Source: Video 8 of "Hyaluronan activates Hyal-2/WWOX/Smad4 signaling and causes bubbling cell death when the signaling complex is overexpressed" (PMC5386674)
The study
The authors treat cultured cells with hyaluronan (HA) and test how the membrane hyaluronidase Hyal-2, the tumour suppressor WWOX and Smad proteins take part in the response.

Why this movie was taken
It is one of a set of time-lapse three-protein FRET movies. Human prostate cancer DU145 cells were transiently transfected, cultured overnight and given HA (25 μg/ml). If Video 8, they carry ECFP-Smad4, EGFP-Hyal-2(-sp) (no GPI anchor, cytosolic) and DsRed-monomer-dn-WWOX (dominant negative, K28T/D29V); if Video 9, only ECFP, EGFP and DsRed-monomer. One panel shows computed FRET signal (FRETc: energy passing from ECFP to EGFP to DsRed) without bright field. The colour bar reads DeltaF/F, -1 to 64,535. Coloured ellipses are fixed measurement regions (ROIs). The authors warn that floating dead cells can give false signal. The printed clock runs from 00:13.996 to 1455:14.000 (apparently min:s), about 15 min per frame; the caption says 20 min. Scale bar 50 µm.

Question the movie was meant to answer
Does FRET signal between the three expressed proteins change over time after HA, and where?

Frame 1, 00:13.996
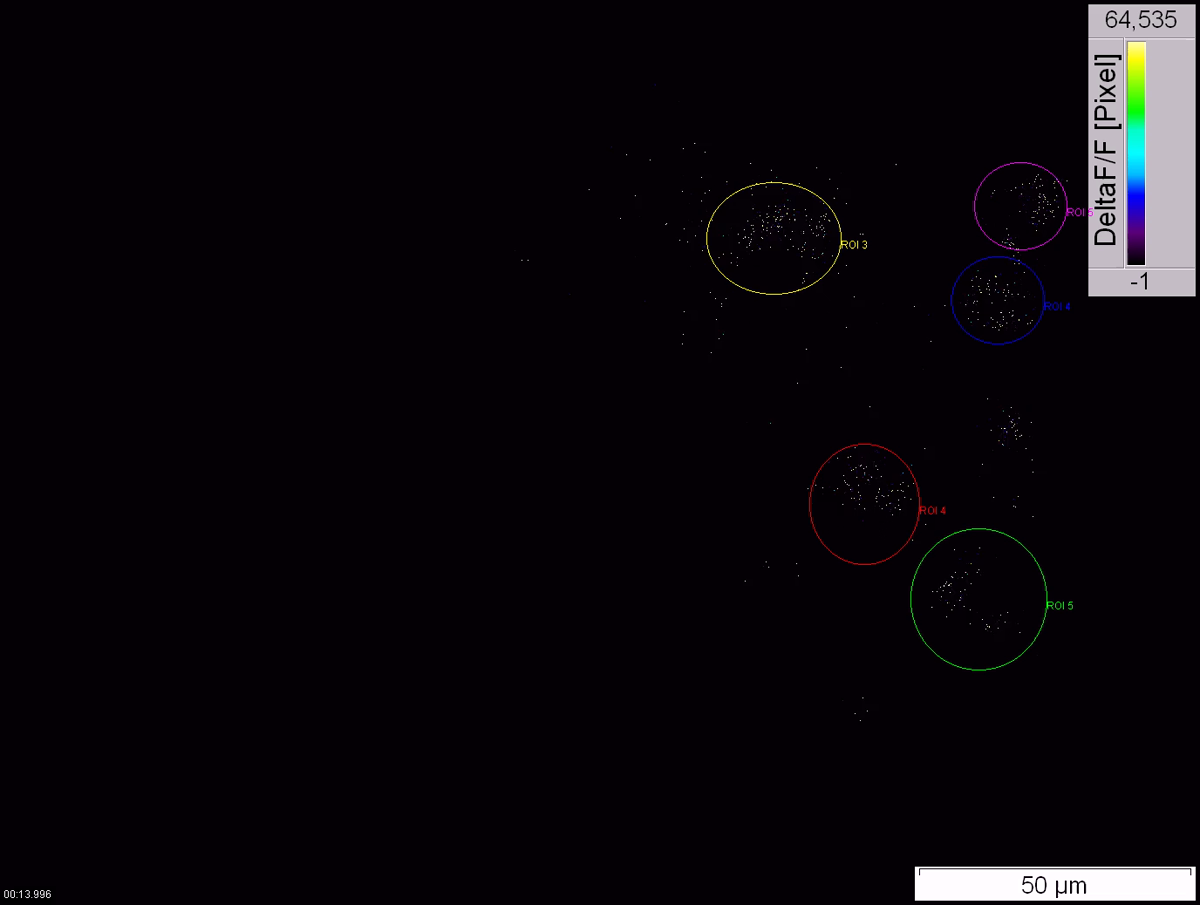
These are DU145 prostate cancer cells, hours into expressing three tagged proteins and newly given hyaluronan. From other work, HA can engage Hyal-2, normally held at the cell surface by a GPI anchor. Hyal-2 then recruits WWOX, an adaptor whose WW domains bind partner proteins, and Smad4, the shared Smad that carries signals into the nucleus. Together they can drive Smad-responsive genes and, when overproduced, cell death (PMC5138198). If this is Video 8, the link broken on purpose is WWOX, whose mutations make it dominant negative. The tagged Hyal-2 sits in the cytosol without its anchor, but with normal WWOX that same form does assemble after HA, and DU145 cells keep a working membrane Hyal-2 of their own (PMC5864757). The movie would then be a negative control, and so it would be as Video 9, where the fluorophores alone set the background; the authors report no signalling for either. Energy passes from ECFP through EGFP to DsRed only across a few nanometres, so FRETc is meant to report close proximity, not protein amount.

At the start, close proximity is scarce: FRETc appears as scattered points gathered in about six cell-sized patches, one outside the ROIs. In ROI 5 the points form an arc around an empty area, perhaps cytoplasm beside a nucleus, though nothing marks the nucleus. Such sparse signal could be weak association, crowding of overexpressed proteins or calculation noise. Dark areas may still hold untransfected cells.

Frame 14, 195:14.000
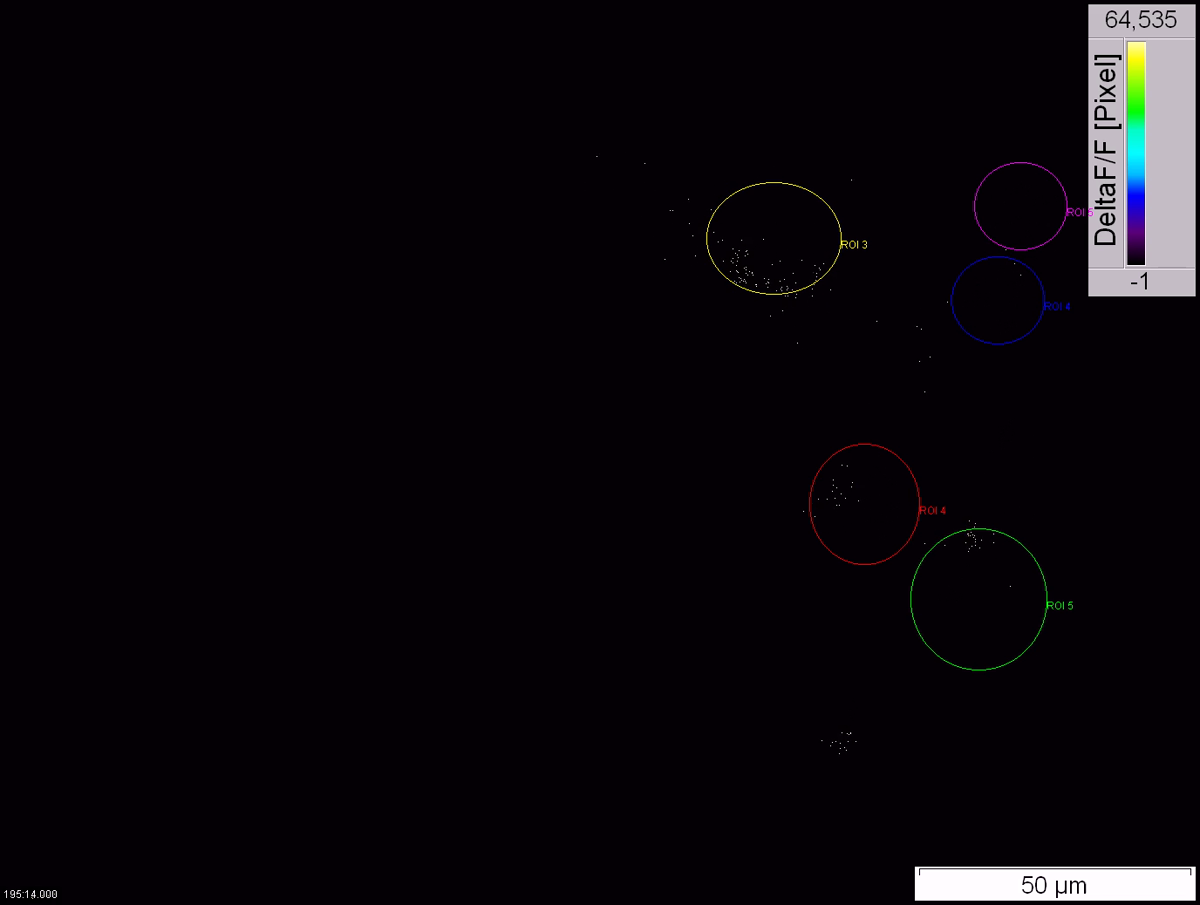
The cells show no steady build-up of three-protein proximity over these three hours. FRETc vanishes from every patch at 15 min, is barely back at 30 and has returned everywhere except ROI 5 by 45 min, so this loss was almost certainly a lapse of focus or detection: separate cells would not empty and refill together. After that it flickers, holding through about 150 min in ROI 3, ROI 4 near ROI 5 and a patch below ROI 5, which was hardly visible at first. The two upper ROIs near the scale regain about half their starting signal at 45 min, then fade almost to nothing by 165-195 min. By 195 min every patch has thinned again.

The cells also seem to move. The patch first seen outside the ROIs probably belongs to one cell crawling about 20 µm in three hours, most of it in the first 75 min, to the edge of ROI 5. ROI 5's original arc has vanished, so its reading now probably comes from this neighbour. In ROI 3, the points now curve along the lower edge, through cell movement or redistribution of the proteins inside it.

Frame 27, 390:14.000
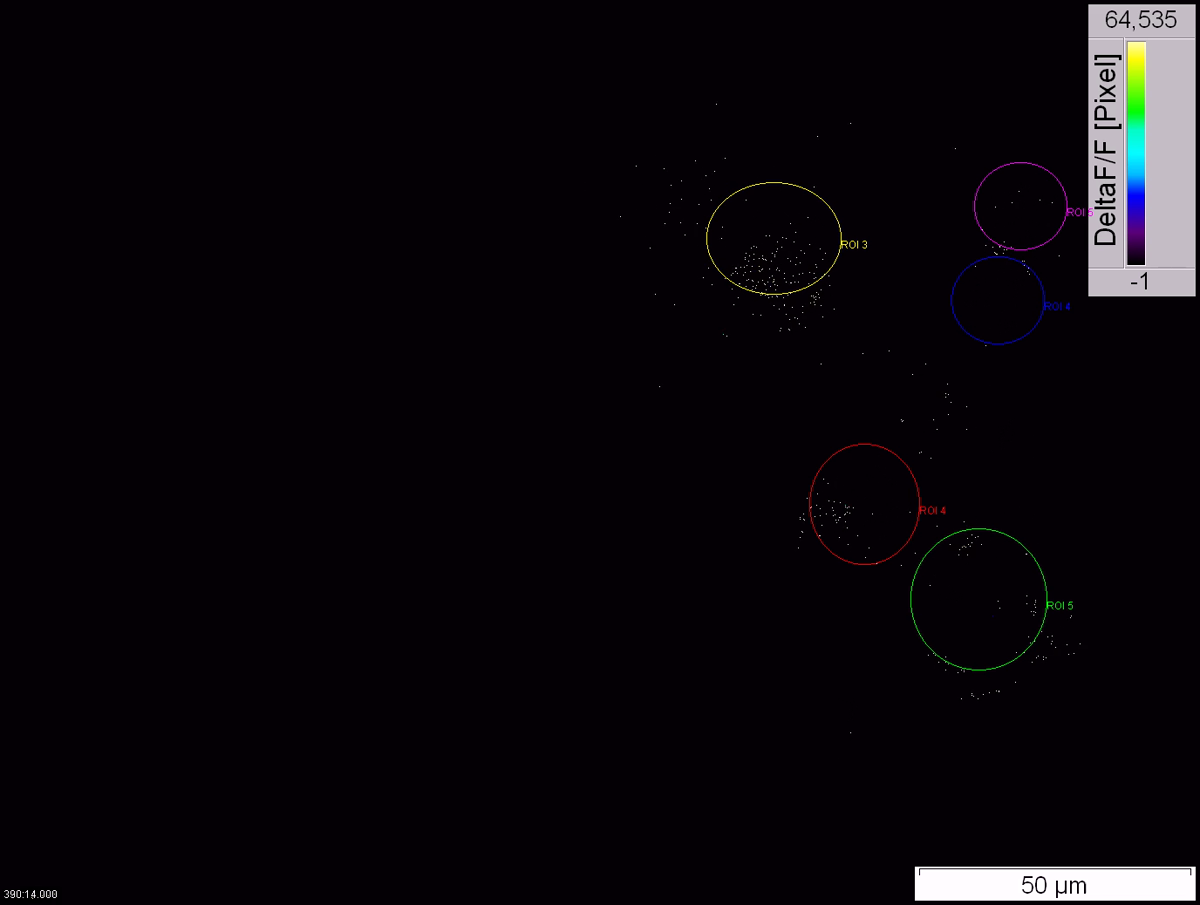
The cells now diverge: three-protein proximity spreads in ROI 3, appears in a cell above ROI 5, and is nearly lost in the patch below ROI 5. In ROI 3 the arc along the lower edge becomes a filled patch by 315-330 min and is still broad, though thinner, at 390 min. Complexes may be forming in a region that lacked them, perhaps including the nucleus, where Smad4 can shuttle, but without a nuclear marker, a cell shifting or changing shape fits equally well. ROI 4 gains until about 345 min, then thins. The patch below ROI 5, already sparse at 195 min, fades to almost nothing by 375 min, so its cell may have lost the association, moved or left focus.

Most of the signalling cells still swing together: they dip at 300 min, rise at 315-345 min and lose more than half of that by 375 min. This favours focus or threshold effects over complexes assembling and breaking down in step.

A sparse arc builds along the lower and right borders of ROI 5 while the upper cluster changes little. The arc could be ROI 5's original cell regaining signal alongside the neighbour.

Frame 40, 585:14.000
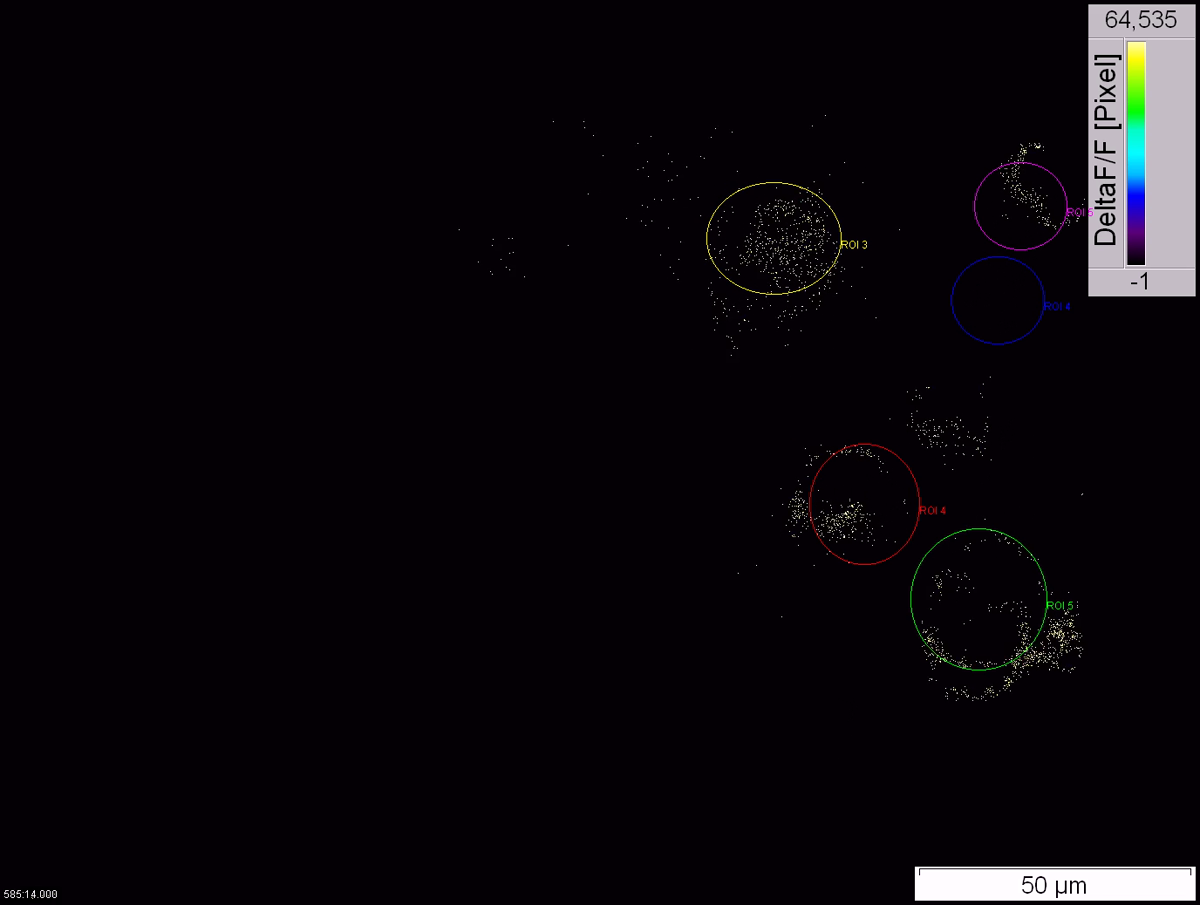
Three-protein proximity now builds in most of the signalling cells, the first sustained rise of the movie. The gain is modest until about 480 min, then FRETc jumps by about 525 min and largely holds through 585 min, unlike the earlier dips and recoveries. More complexes may be forming, hours after HA. Continued expression and DsRed maturation could also raise proximity through crowding, and a focus shift could contribute to the shared jump.

The cells differ in where the proteins meet. In ROI 3, FRETc fills a compact oval of about 15 µm; that size would fit a nucleus, but a rounded cell fits too. Around ROI 5 it concentrates in a dense cluster beside the lower right border and arcs around empty areas, perhaps cytoplasm around nuclei or vacuoles. The cell above ROI 5 gains a cup-shaped signal.

A band appears in the upper ROI near the scale while the one below empties, so one cell probably moved between them. Without bright field, rounding, dying cells cannot be excluded.

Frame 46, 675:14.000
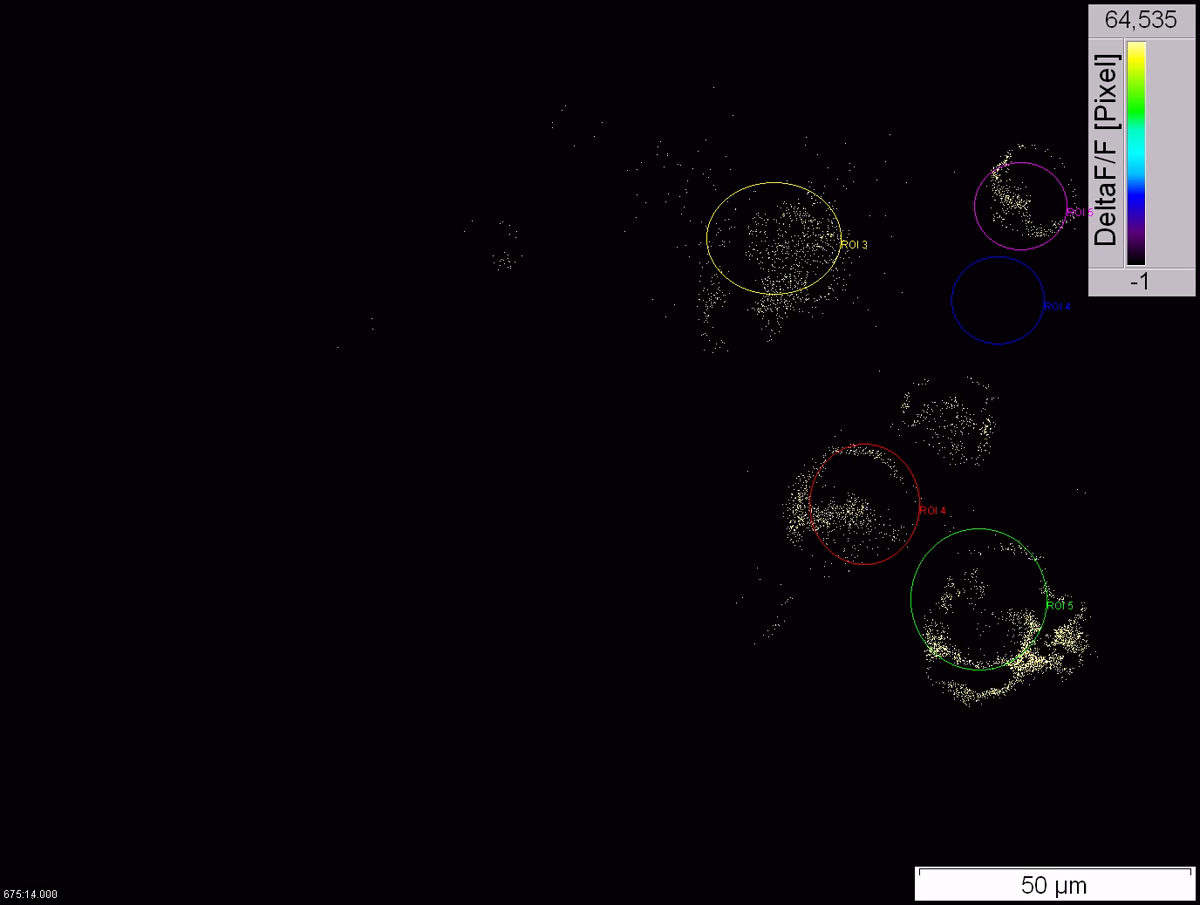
The cells around ROI 5 bring the three proteins together more and more densely, and they do so in the places already marked out at 585 min. After a brief dip near 600 min, FRETc there climbs gradually to 660 min, then jumps at 675 min, turning the sparse arcs into nearly continuous bands around empty areas. Because those empty areas hold their places, they are probably real structures such as nuclei, vacuoles or blebs, with the complexes, or simply crowded proteins, confined to the cytoplasm around them.

The slow climb differs between cells: by 660 min ROI 4, the cell above ROI 5 and the upper ROI near the scale have gained about a third to a half, while ROI 3 has not changed. The jump at 675 min does not differ much: every cell, ROI 3 included, gains roughly 40-80% within 15 min, so a shared change in focus or detection probably drives that step on top of the slower build-up. ROI 4 now shows a clearer peripheral arc. ROI 3's patch spreads a few micrometres below the ROI, so the cell is probably shifting or changing shape. The lower ROI near the scale stays almost empty.

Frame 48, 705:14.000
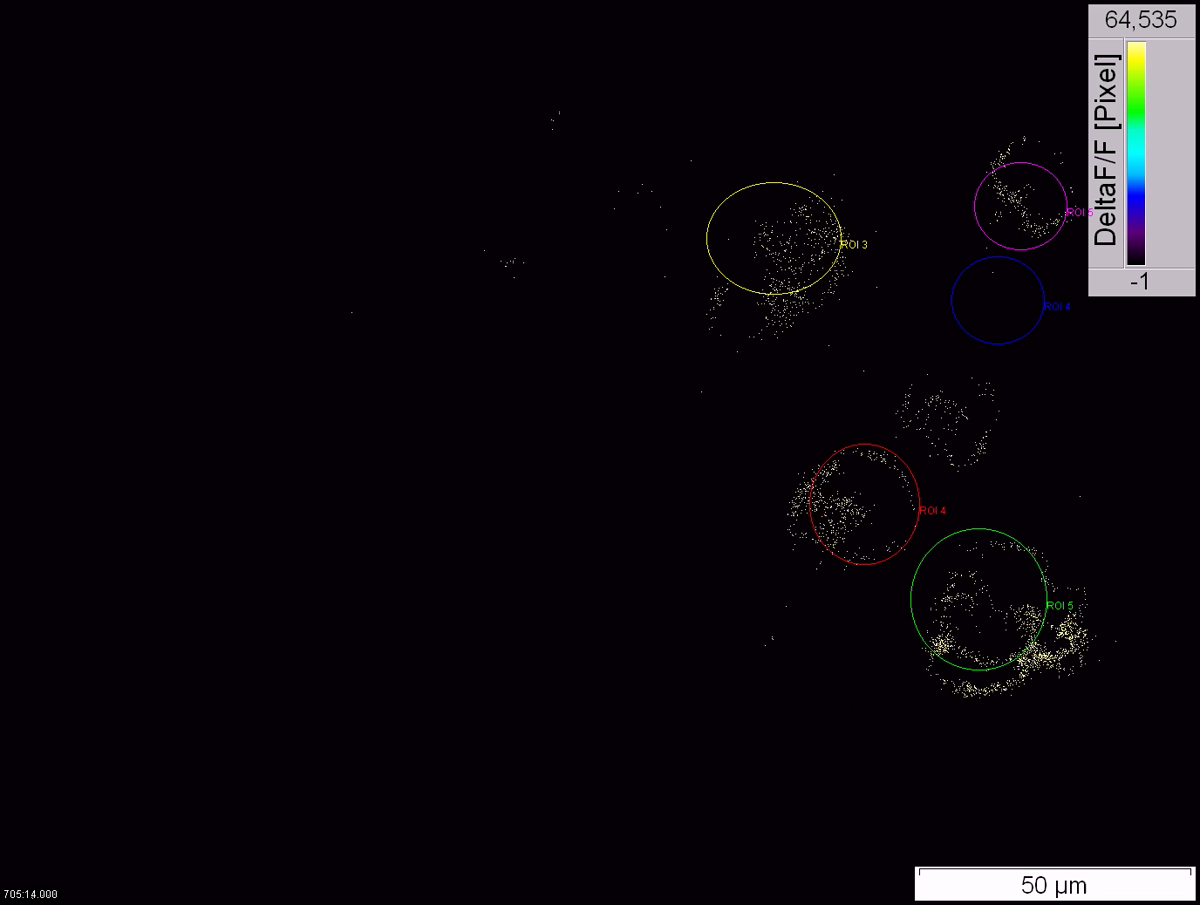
The cells keep three-protein proximity in the same places but lose much of its density together. FRETc rises slightly further at 690 min, then falls by about 40-50% by 705 min in ROI 3, ROI 4, the cell above ROI 5, the group around ROI 5 and the upper ROI near the scale. Separate cells are unlikely to dismantle complexes in step, so a focus or threshold effect probably contributes, as it probably did to the shared jump at 675 min, although a shared response to HA remains possible.

The spatial pattern is sturdier. Around ROI 5 the proteins still meet in bands bordering the same empty areas, densest beside its lower right border, which supports stable cell structures. In ROI 4, a sparse rim now extends around the right and lower sides of an empty area, as peripheral cytoplasm around a nucleus, vacuole or bleb might. This could reflect redistribution or a small change in cell shape.

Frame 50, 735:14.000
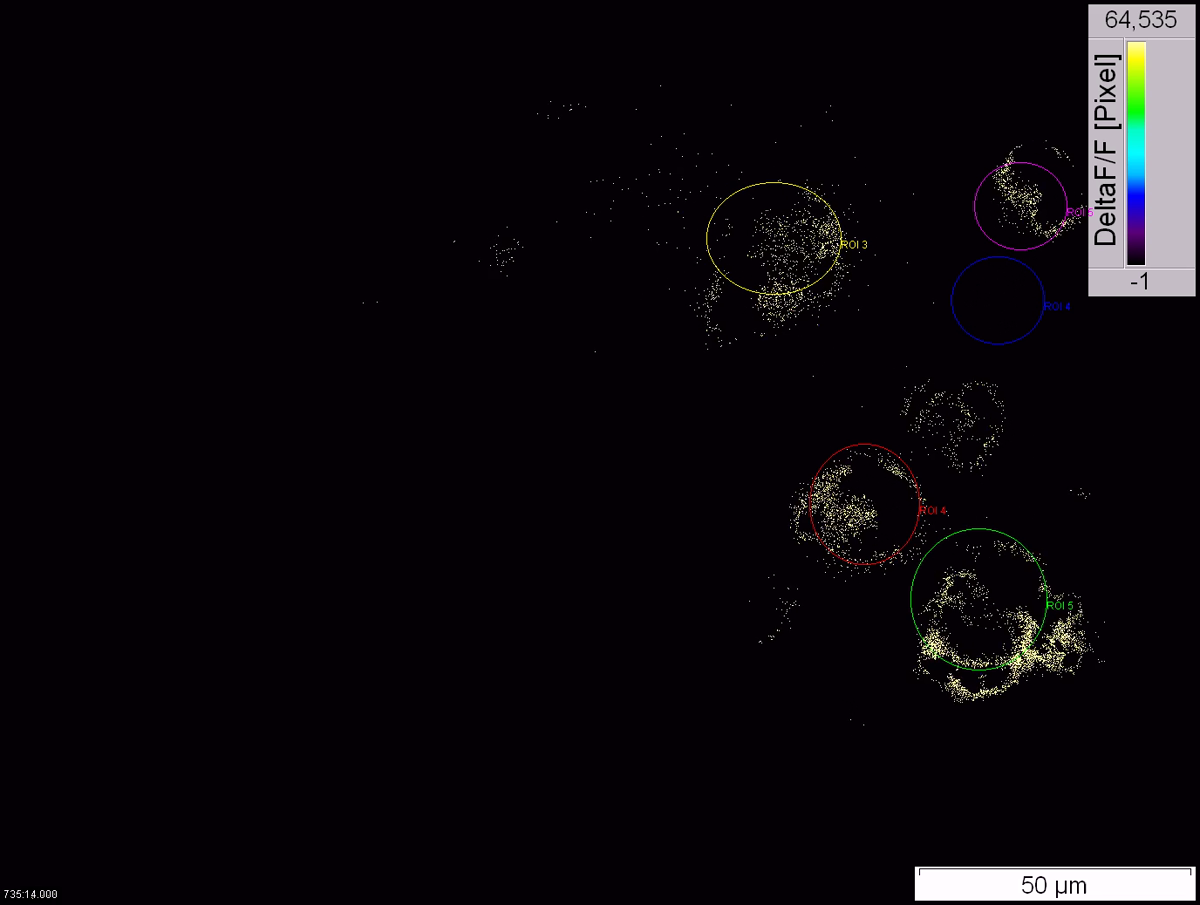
The cells regain the three-protein proximity they lost at 705 min, in the same compartments, so that loss was a dip rather than lasting breakdown of the complexes. FRETc rises by about a quarter to a half in every cell by 720 min, then again by 735 min, to above the 690 min level in most of them. The shared swing still suggests that focus or threshold contributes, on top of the slower build-up.

In ROI 4, the proteins meet in a dense mass on one side and a thickening rim around an empty area of about 10 µm. That size would suit a nucleus excluded from cytoplasmic signal, though a vacuole or bleb remains possible. Around ROI 5, bands again enclose empty areas, with sparse points running between an upper and a lower one, so there may be two compartments.

Faint patches beside ROIs 3 and 5, seen on and off before, strengthen with the rest, as weakly expressing cells, processes or floating debris near the detection limit would. The lower ROI near the scale stays empty.

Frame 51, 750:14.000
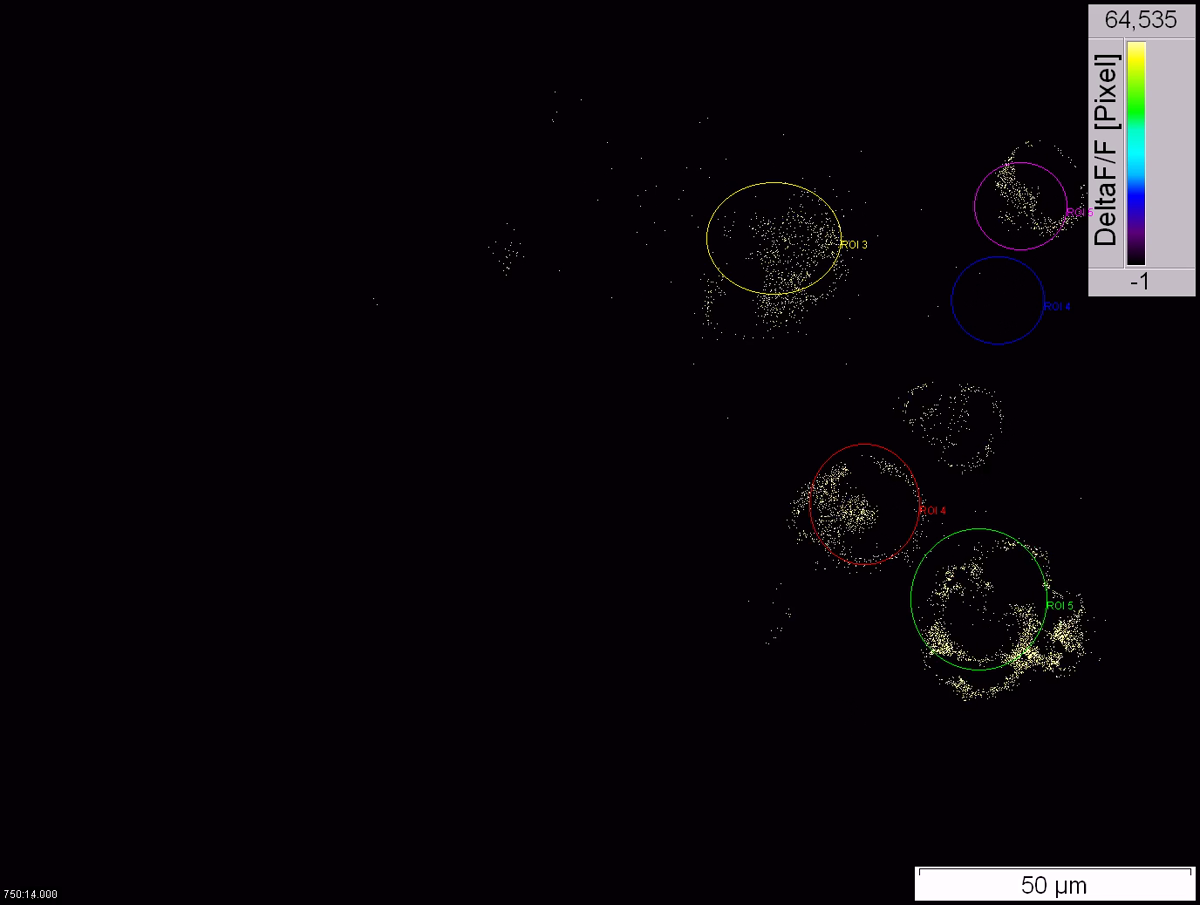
The cells keep the three proteins close in the same compartments, and the modest thinning of FRETc in ROI 3, ROI 4 and the group around ROI 5 is within the flicker seen before. The faint patches beside ROIs 3 and 5 fade too, as expected for signal near the detection limit. The main build-up since about 480 min therefore persists, with no clear new assembly or loss.

Around ROI 5 the change is less uniform. The bands along the lower border thin while the sparse arc along the upper border becomes more complete. In the neighbouring cell or protrusion beside the right border, a rim around an empty area a few micrometres wide breaks up, leaving compact clusters. A uniform threshold shift would not raise one edge while lowering another, so small changes in cell shape, shifting vacuoles or blebs, or local focus probably contribute. One frame cannot separate these from noise. The larger empty areas remain, still fitting excluded nuclei or vacuoles.

